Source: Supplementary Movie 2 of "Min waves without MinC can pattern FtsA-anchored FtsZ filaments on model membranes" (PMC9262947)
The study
The authors make E. coli division proteins in a cell-free expression system (PURE) and place them on flat supported lipid bilayers or in droplets, to test how the Min proteins (MinD, MinE, with or without MinC) and membrane-anchored FtsZ affect each other. FtsZ does not bind lipids itself; FtsA is one of its membrane anchors.

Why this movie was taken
It is the control without FtsA. Only MinD and MinE were expressed from DNA (with DnaK chaperone mix); purified eGFP-MinC (0.5 µM), FtsZ-A647 (3 µM), ATP and GTP were then added, and the mix was put on a supported bilayer. There are no cells. Green is eGFP-MinC; magenta is FtsZ labelled with Alexa Fluor 647; where both are bright the overlay looks grey to white. Confocal, 100× objective, 37 °C. The file opens with a text card; the last frame is a single overlay panel. Scale bar stated as 10 µm; frame interval not stated.

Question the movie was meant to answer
Without FtsA, how are FtsZ and MinC distributed on the membrane over time, relative to each other, and does FtsZ form any structures?

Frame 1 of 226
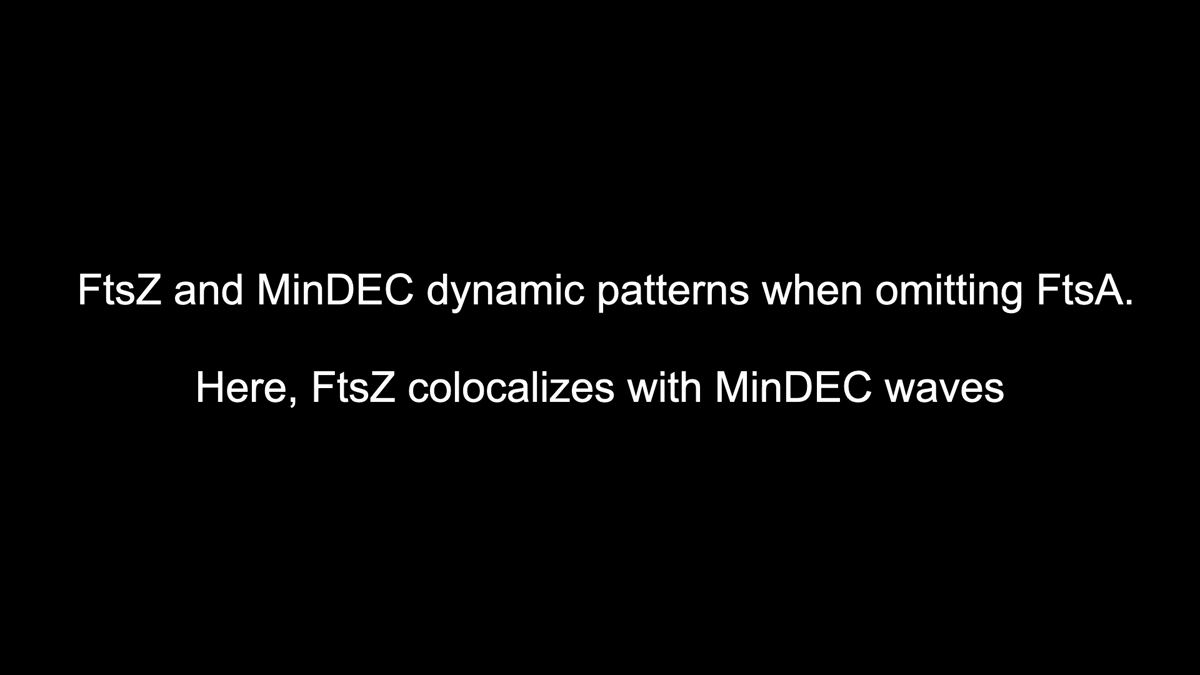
The system is a cell-free rebuild of how *E. coli* positions its division machinery, with a flat lipid bilayer in place of the cell membrane. From other work, MinD dimerises with ATP and inserts a short amphipathic helix into the membrane, where it recruits more MinD, MinC and MinE. MinE triggers MinD's ATPase, so MinD falls off, taking MinC with it, and must exchange nucleotide in solution before rebinding. Repeated attachment and release produces travelling waves on a flat bilayer, and MinC rides along as a passenger on MinD; here eGFP-MinC reports where it is.

FtsZ polymerises with GTP into protofilaments but cannot hold lipids itself. With FtsA as anchor it can form membrane-bound filaments, which MinC antagonises, so FtsZ is expected to be pushed out of MinC-rich zones. Without FtsA, the obvious route to the membrane is indirect: MinC bound to MinD can also bind FtsZ, including its C-terminal tail. The control therefore asks whether FtsZ-A647 stays in solution, follows the MinC waves, or builds structures.

The proteins' state cannot be judged yet, because this frame is only a title card. It says FtsZ colocalises with MinDEC waves, a claim the coming frames must support.

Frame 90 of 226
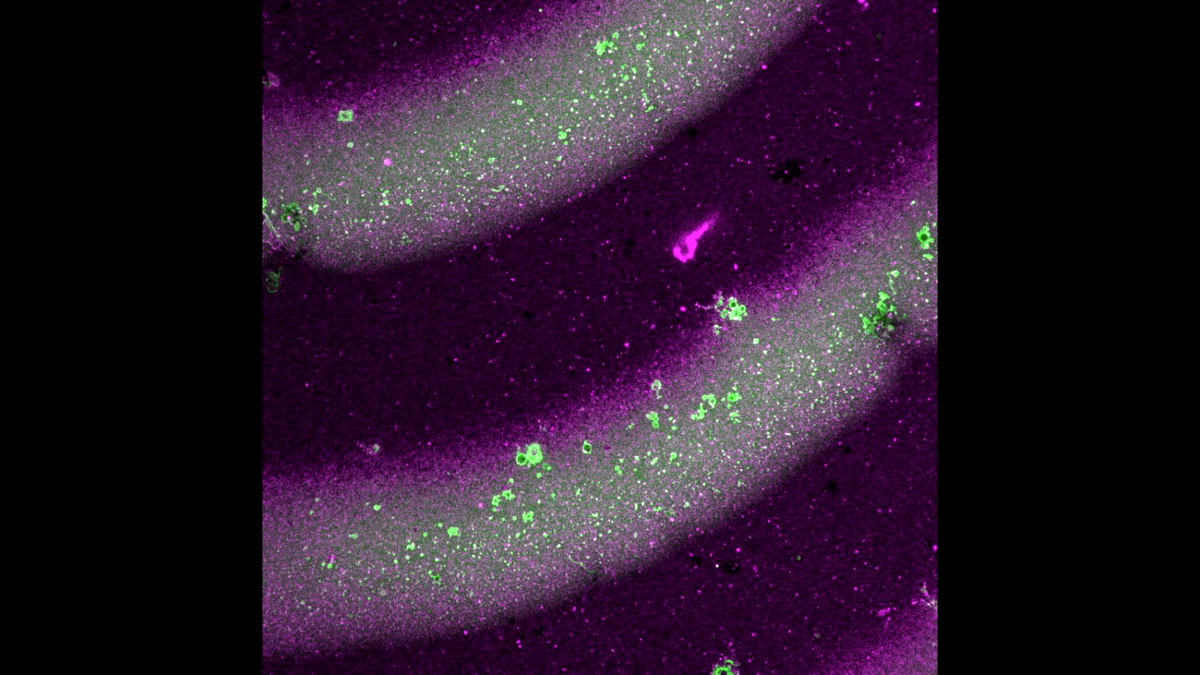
MinD and MinE have organised into surface waves: eGFP-MinC, riding on MinD, occupies broad curved bands separated by troughs where MinD has presumably been released. FtsZ-A647 is enriched in the same bands and low between them, so without FtsA it is not excluded from MinC-rich membrane. The likeliest link is FtsZ held by MinC on MinD, though this overlay cannot show binding.

The overlap is not exact. Along one side of each band, FtsZ extends beyond MinC as a diffuse fringe, while the other edge is sharper and contains both. FtsZ may be arriving before MinC or leaving after it; one frame cannot give the travel direction, and unequal channel display could exaggerate the fringe.

FtsZ forms no filament network here, only fine speckle and scattered puncta; the bright comet-shaped body in a trough, lacking MinC, is probably an aggregate. The small MinC-rimmed rings, mostly within bands, are probably adherent vesicles coated by MinD.

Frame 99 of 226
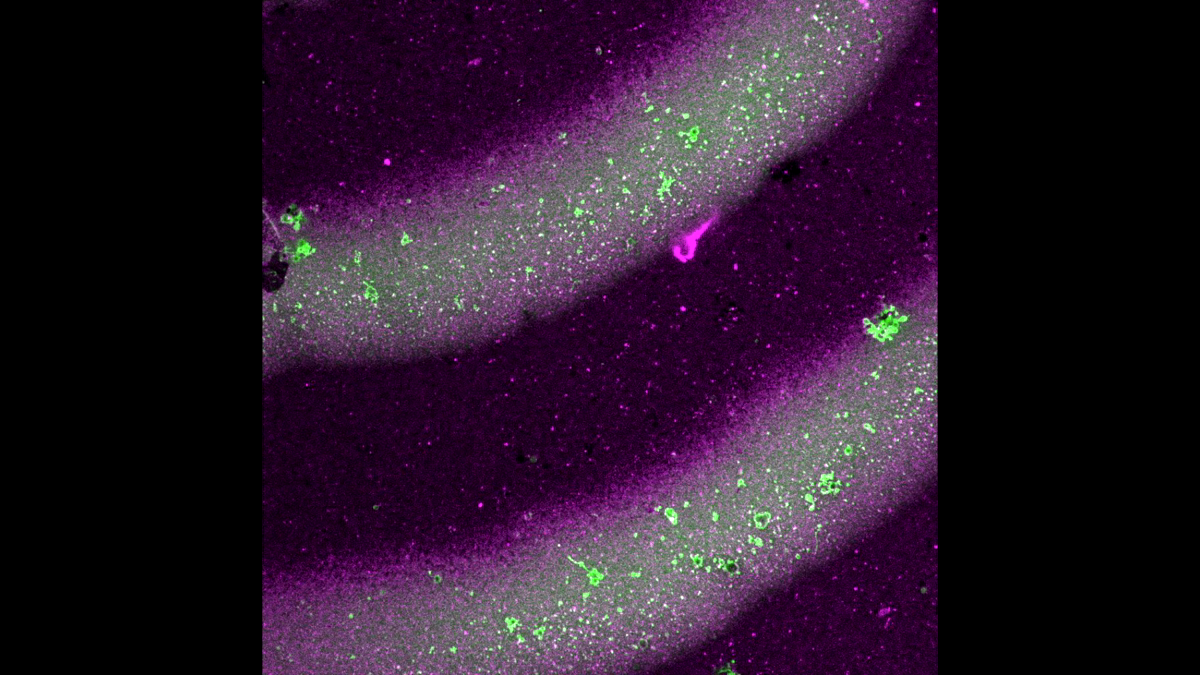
The MinDE wave has advanced across the membrane towards its sharper edge by about a quarter of the band spacing. Frames 91 to 98 repeat frame 90, so this is a single time step, and the direction rests on assuming the smallest displacement between these near-parallel bands. FtsZ-A647 moves with eGFP-MinC, so its enrichment is renewed at each new position, through repeated attachment and release. The bands keep a similar width and spacing, as expected of a sustained wave.

This direction suggests an answer on the fringe. MinC and FtsZ appear together at the front, where FtsZ levels off sooner while MinC keeps building to mid-band, and FtsZ outlasts MinC at the rear. From other work, MinE density peaks behind MinD in such waves and competes with MinC for the same site on MinD [PMC6803595], so MinC may leave first while FtsZ, perhaps as short polymers held by residual MinC, detaches more slowly.

The adherent bodies support the vesicle reading: clusters overtaken by the rear lose their MinC rims, while dark patches in the former trough gain them in place. The comet-shaped FtsZ body and several puncta stay put, consistent with stuck aggregates; no filament network has formed.

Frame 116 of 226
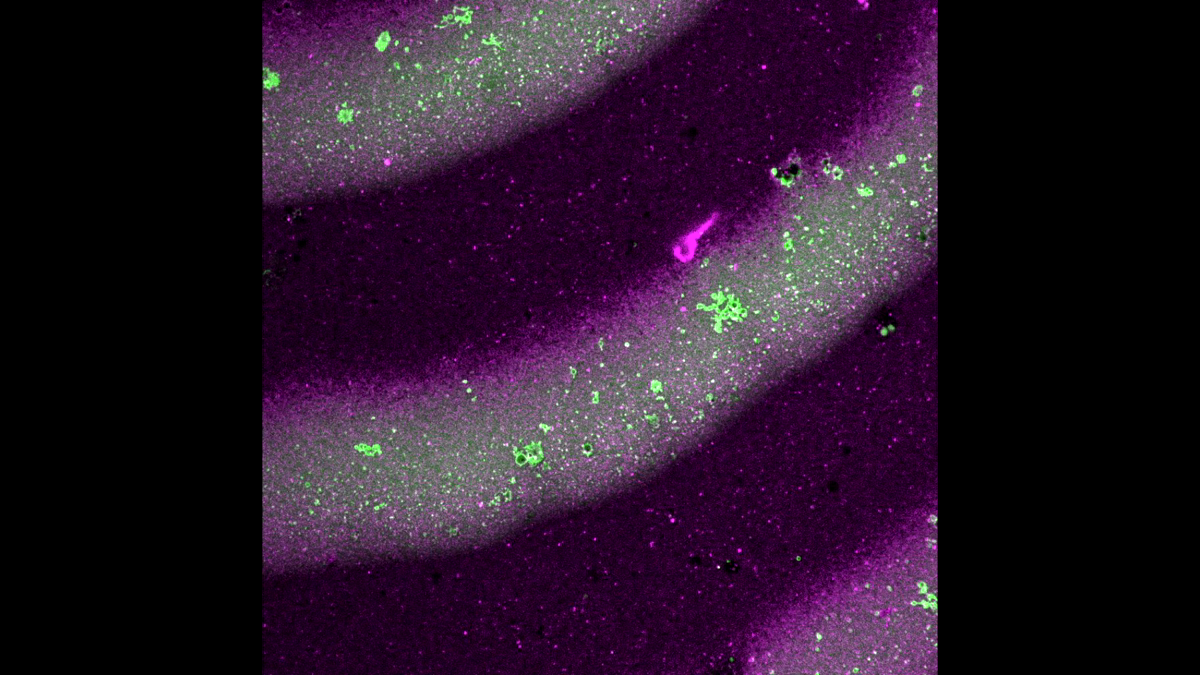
The MinDE wave has now passed completely over fixed patches of membrane, and FtsZ-A647 completes each cycle with it: FtsZ binds at the front with eGFP-MinC, lingers briefly at the rear, then falls to the low trough level. The comet-shaped FtsZ body stays in place as a landmark: it lay just ahead of the front, was inside the band in the one picture between, and now sits at the trailing FtsZ fringe while the next band follows. This fits the travel direction inferred earlier but does not test it independently, because each step is again about a quarter of the band spacing.

The adherent vesicles report the same cycle. The dark cluster just ahead of the front gained MinC rims and is now losing them at the rear. The one nearer the body was still dark when the front reached it at frame 108 and notched that front; it is now brightly rimmed and the front beyond it is almost smooth, so it seems to delay MinD locally without stopping the wave. MinD probably binds and leaves these membranes in step with the bilayer.

FtsZ leaves no filament trail behind the wave, suggesting that its membrane hold is reversible and depends on MinC–MinD. The body itself persists after the wave passes, as expected of an inert aggregate.

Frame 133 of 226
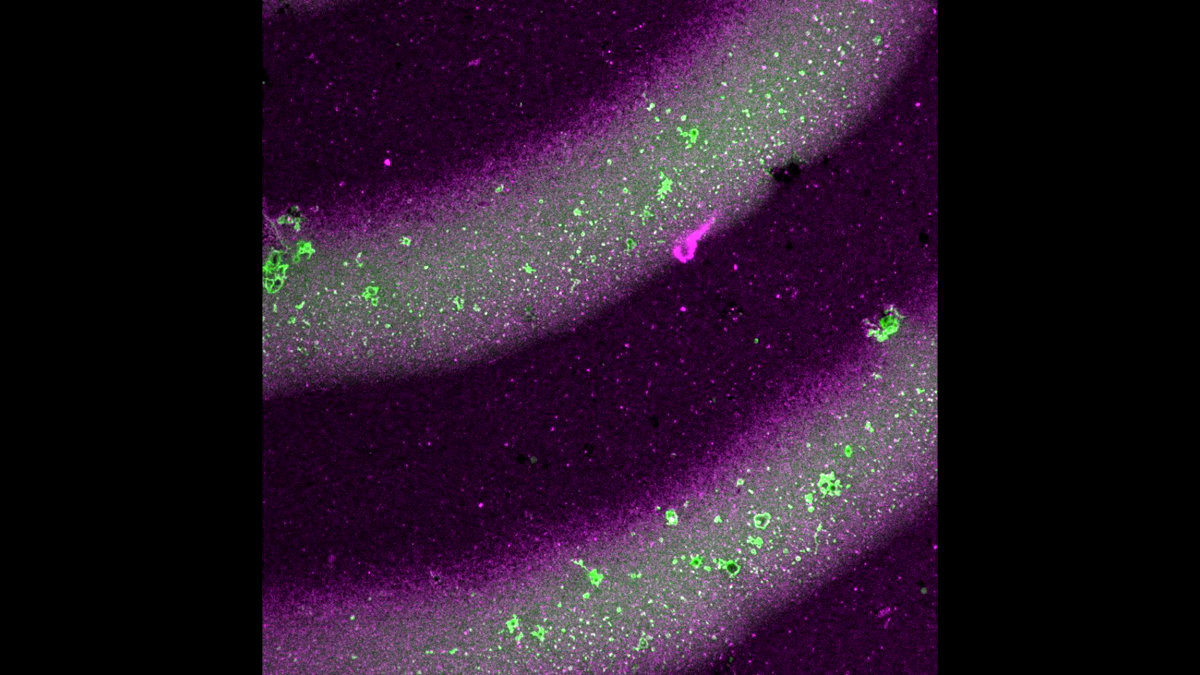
MinDE has carried one membrane region through a complete trough and into the next wave: the comet-shaped FtsZ body, left at the trailing FtsZ fringe of one band, now meets the front of the next. That band again has FtsZ at its front and an FtsZ fringe behind MinC, so the rear lag is reproducible. Released proteins probably recharge in solution and rebind, with MinC–MinD again bringing FtsZ to the bilayer.

The vesicles add timing. The dark cluster now at the front is still unrimmed, whereas clusters deeper in the bands are strongly coated, so MinC probably accumulates on them after the front arrives. Those at the rear had whiter rims before going dark, consistent with FtsZ outlasting MinC there too.

Within the lower band, a short thread attached to a vesicle has gained MinC in place, so it is more likely a coated lipid tube than an FtsZ bundle. FtsZ still forms no filament network.

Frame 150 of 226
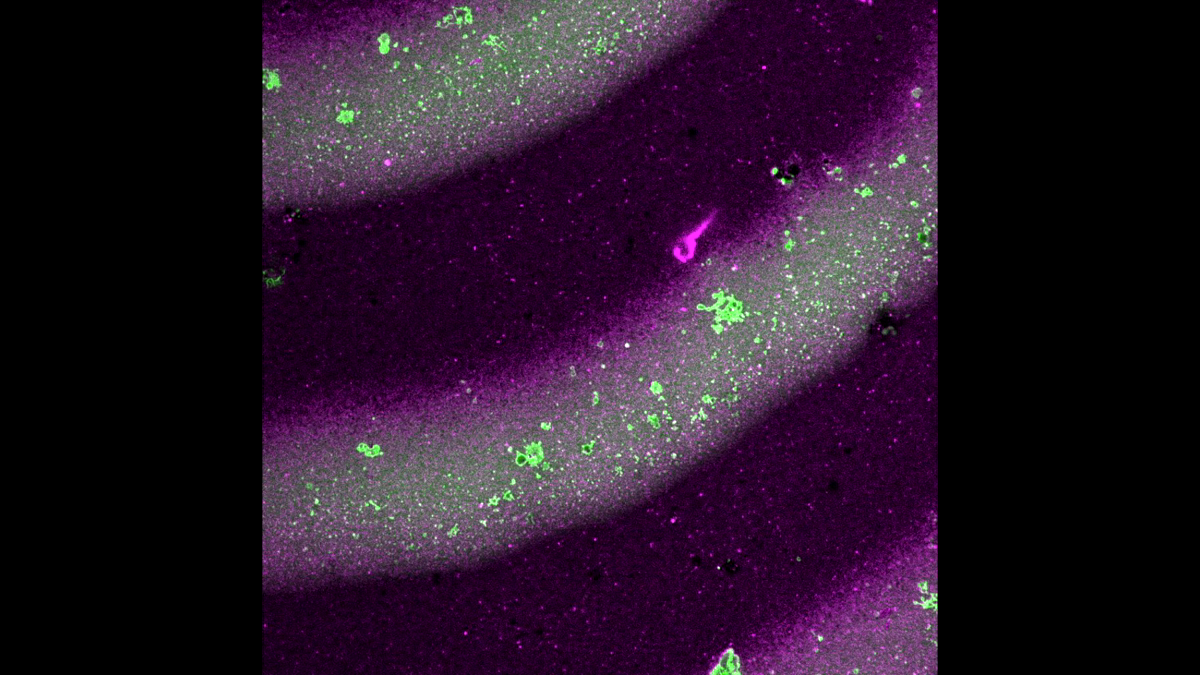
MinDE has completed about one wave period at a fixed patch of membrane: the comet-shaped FtsZ body is back at the trailing FtsZ fringe, as it was 34 frames, or four pictures, ago. The fronts stand slightly further on than they did then, so the period is nearer 33 frames. The body was inside the band in only one picture between meeting the front and reaching the fringe, so its crossing is only roughly timed at 17 frames. The bands' own widths are a better guide: MinC covers a little under two-fifths of the wave spacing and FtsZ nearly half, so each patch holds FtsZ longer than MinC. While inside the band the body carried about as much MinC signal as the surrounding bilayer, slightly more at its tip, so coated membrane around it is explanation enough.

The vesicle cluster that was dark at the front became densely MinC-coated, then lost most of its coat as the rear arrived. The next cluster, just ahead of the body, repeated this: it stayed dark while the front reached it and is now coated. It notched the front again, holding it back by several per cent of a cycle, and the front beyond it is smooth. Such clusters probably delay MinD locally, perhaps by obstructing the bilayer or adding membrane to fill. FtsZ again leaves no filaments behind.

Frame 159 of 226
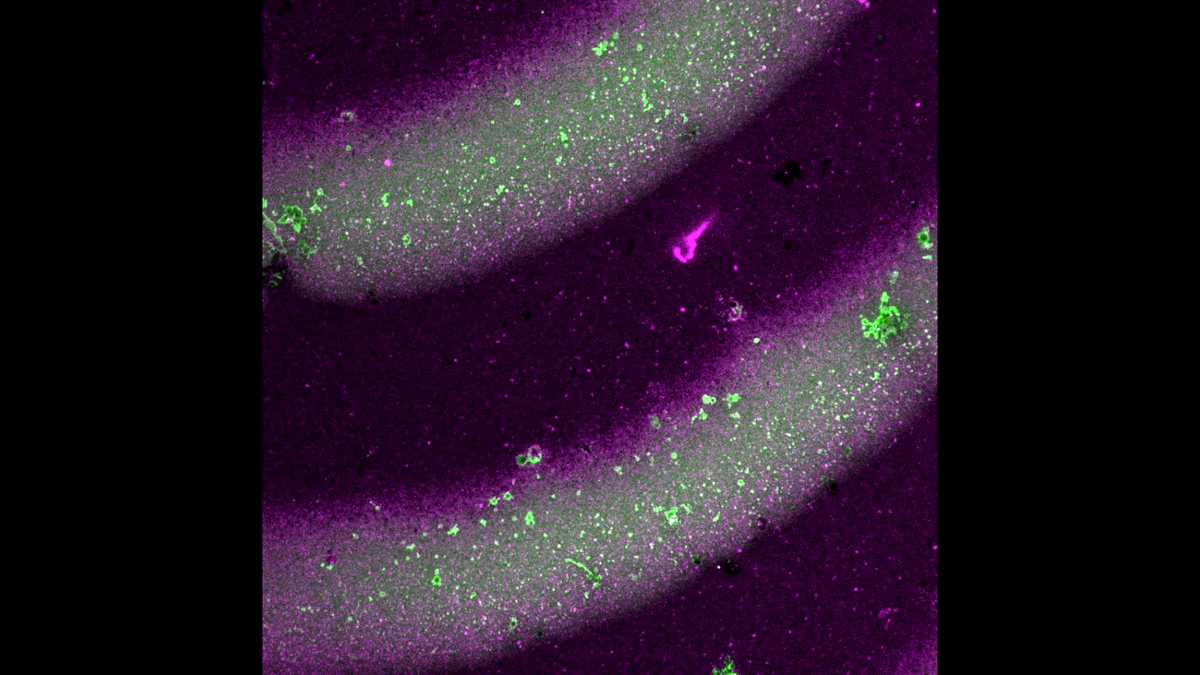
MinDE has moved the bands forward by roughly a quarter of a cycle, releasing FtsZ-A647 and eGFP-MinC from the membrane around the comet-shaped body, which now lies in a trough with the next front approaching.

The large vesicle cluster beside that body was densely MinC-coated and now keeps only faint, mixed MinC and FtsZ rims, just behind the bilayer's FtsZ fringe. A vesicle pair further along the rear still has clear rims, one of them whiter. Adherent membrane therefore seems to release both proteins slightly later than the flat bilayer, perhaps because curvature or crowding slows MinD turnover. Meanwhile, the dark cluster that dented the front is now heavily coated inside the band, as before.

A short thread has gained MinC where none was visible in the trough, apparently the one seen at frame 133. Losing and regaining its coat fits a lipid tube better than an FtsZ bundle. FtsZ otherwise shows only diffuse signal and puncta, without a filament network.

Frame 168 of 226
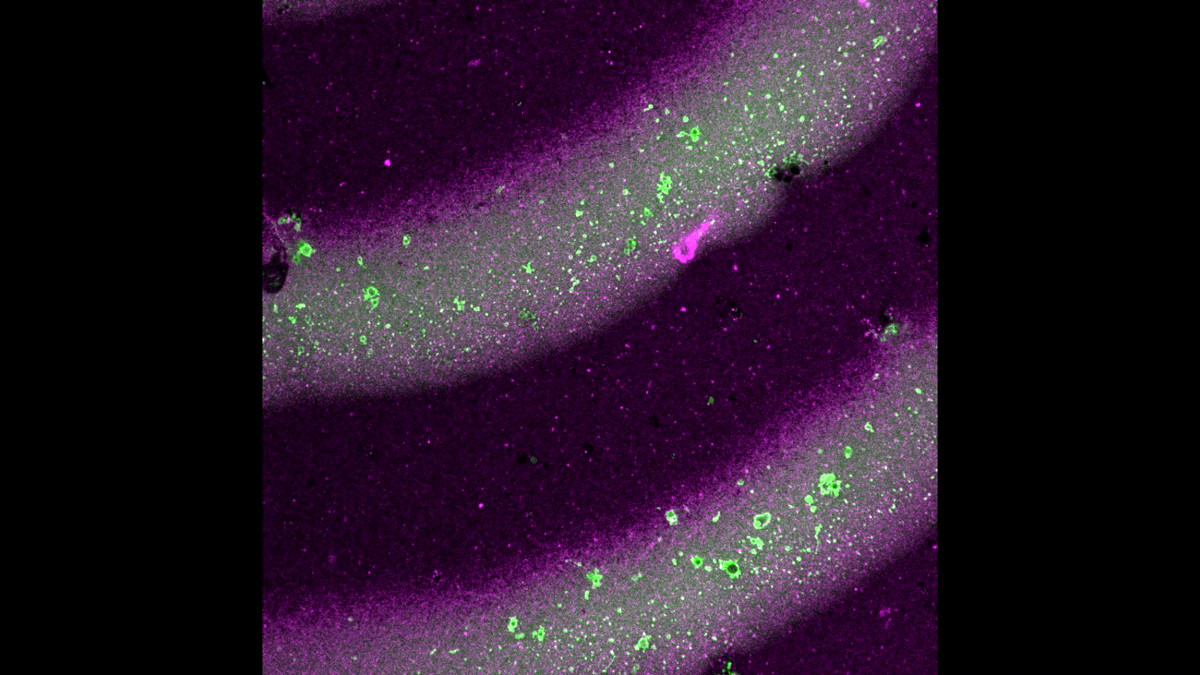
MinDE has refilled the trough around the comet-shaped FtsZ body, bringing eGFP-MinC and FtsZ-A647 back to the bilayer together. The body meets a front again 35 frames after frame 133, and that front now reaches slightly further than it did then, as a period of about 33 frames predicts. The cycle is therefore holding its pace with no visible sign of running down.

The front lags at the dark vesicle cluster beyond the body, which is just starting to gain MinC at its edges. In the next band, three vesicles or clusters that were dark at the front are now strongly coated. At that band's rear, the densely coated cluster has lost most of its MinC, and two vesicle groups behind it have gone dark, so their slower release was a delay rather than permanent trapping.

The short thread, now near the rear, is fainter and whiter while its vesicle stays coated. This again suggests a lipid tube on which FtsZ outlasts MinC. No FtsZ filament network remains in the newly cleared trough, only puncta.

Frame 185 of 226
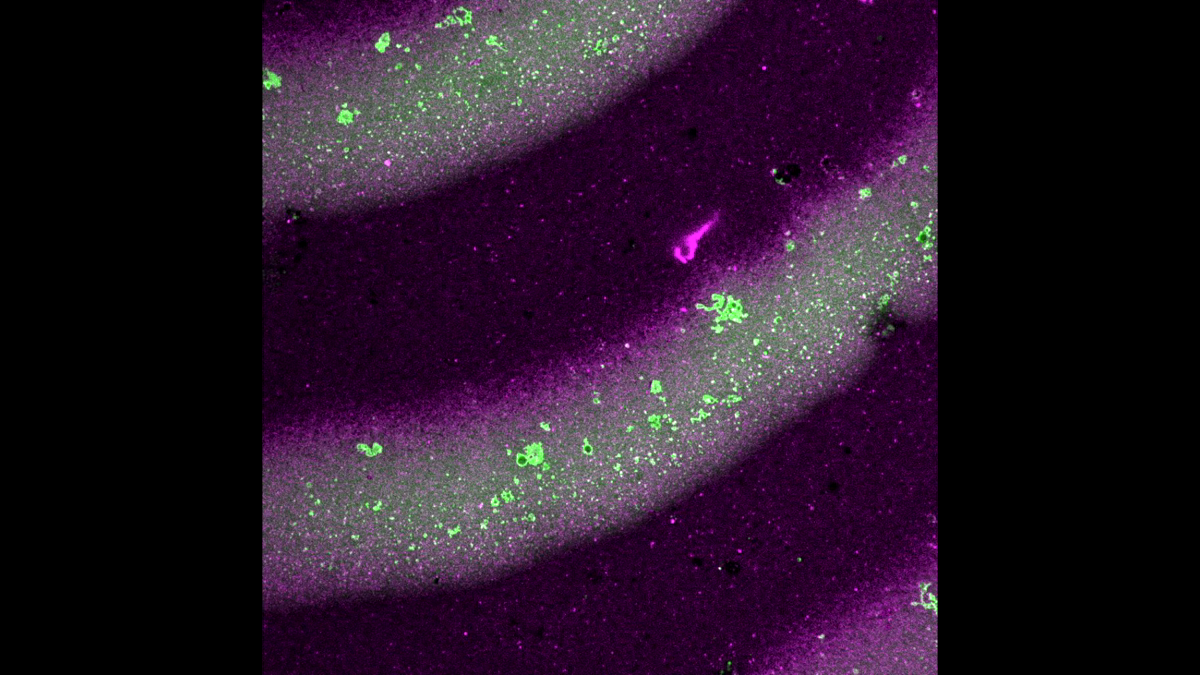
FtsZ-A647 leaves vesicle membranes after eGFP-MinC, as it does on the flat bilayer. The cluster that was densely MinC-coated deep in the leading band first lost its MinC, kept an FtsZ rim at the rear, and is now dark in the trough. Beyond the comet-shaped body, a vesicle just behind the band now shows the same FtsZ-only rim. FtsZ is probably held by MinC too sparse to see, with polymer contacts slowing its release, since it has no lipid anchor of its own.

The wave again crossed the comet-shaped body within about 17 frames. The cluster beyond it gained a heavy coat and lost nearly all of it. A second cluster notched the front while its threads were only starting to load, then became a branched, MinC-rich tangle, brightest as the band's rear nears, so vesicles both load and unload late. Its threads also carry FtsZ, moderately above the surrounding bilayer, but are far more enriched in MinC. They are therefore probably MinD-coated lipid tubes with FtsZ as a passenger rather than FtsZ bundles; FtsZ still builds no filament network on the bilayer.

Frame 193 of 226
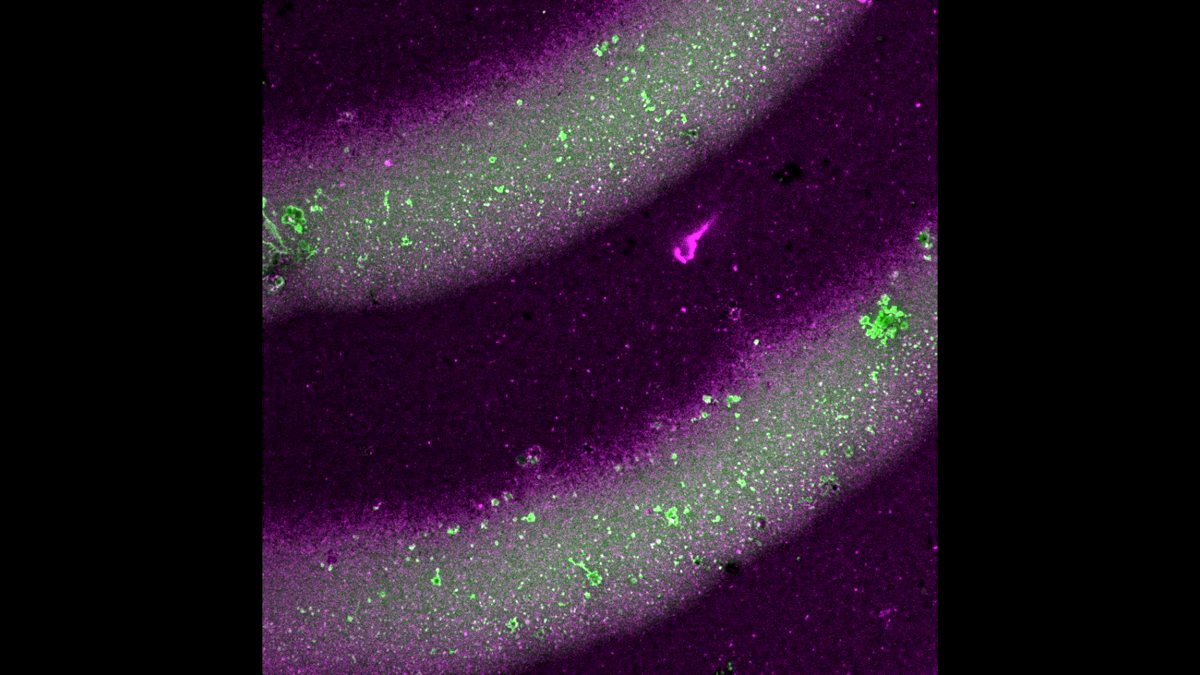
MinDE has advanced about another quarter cycle, stripping the vesicles and tubes it had just coated. The branched tangle near the comet-shaped body has lost its eGFP-MinC, leaving only faint FtsZ-A647 rims and puncta in the trough. Its threads have vanished from both channels together with the wave, so they depend on the Min cycle rather than forming a lasting FtsZ bundle. They are probably lipid tubes, now bare or retracted; in other work, MinDE cycles repeatedly drew flat vesicles out into tubules that then retracted [PMC7986748]. The densely coated cluster deep in the band is also down to an FtsZ-rich rim with traces of MinC. Beyond the comet-shaped body, the vesicle that had only an FtsZ rim is now dark, so FtsZ release there is late but complete.

MinD is meanwhile loading new membrane: the cluster that dented the leading front is now a heavily MinC-coated mass near the rear, and a vesicle with a thread has gained MinC where the trough showed none. FtsZ still shows only diffuse signal, rims and puncta, without a filament network.

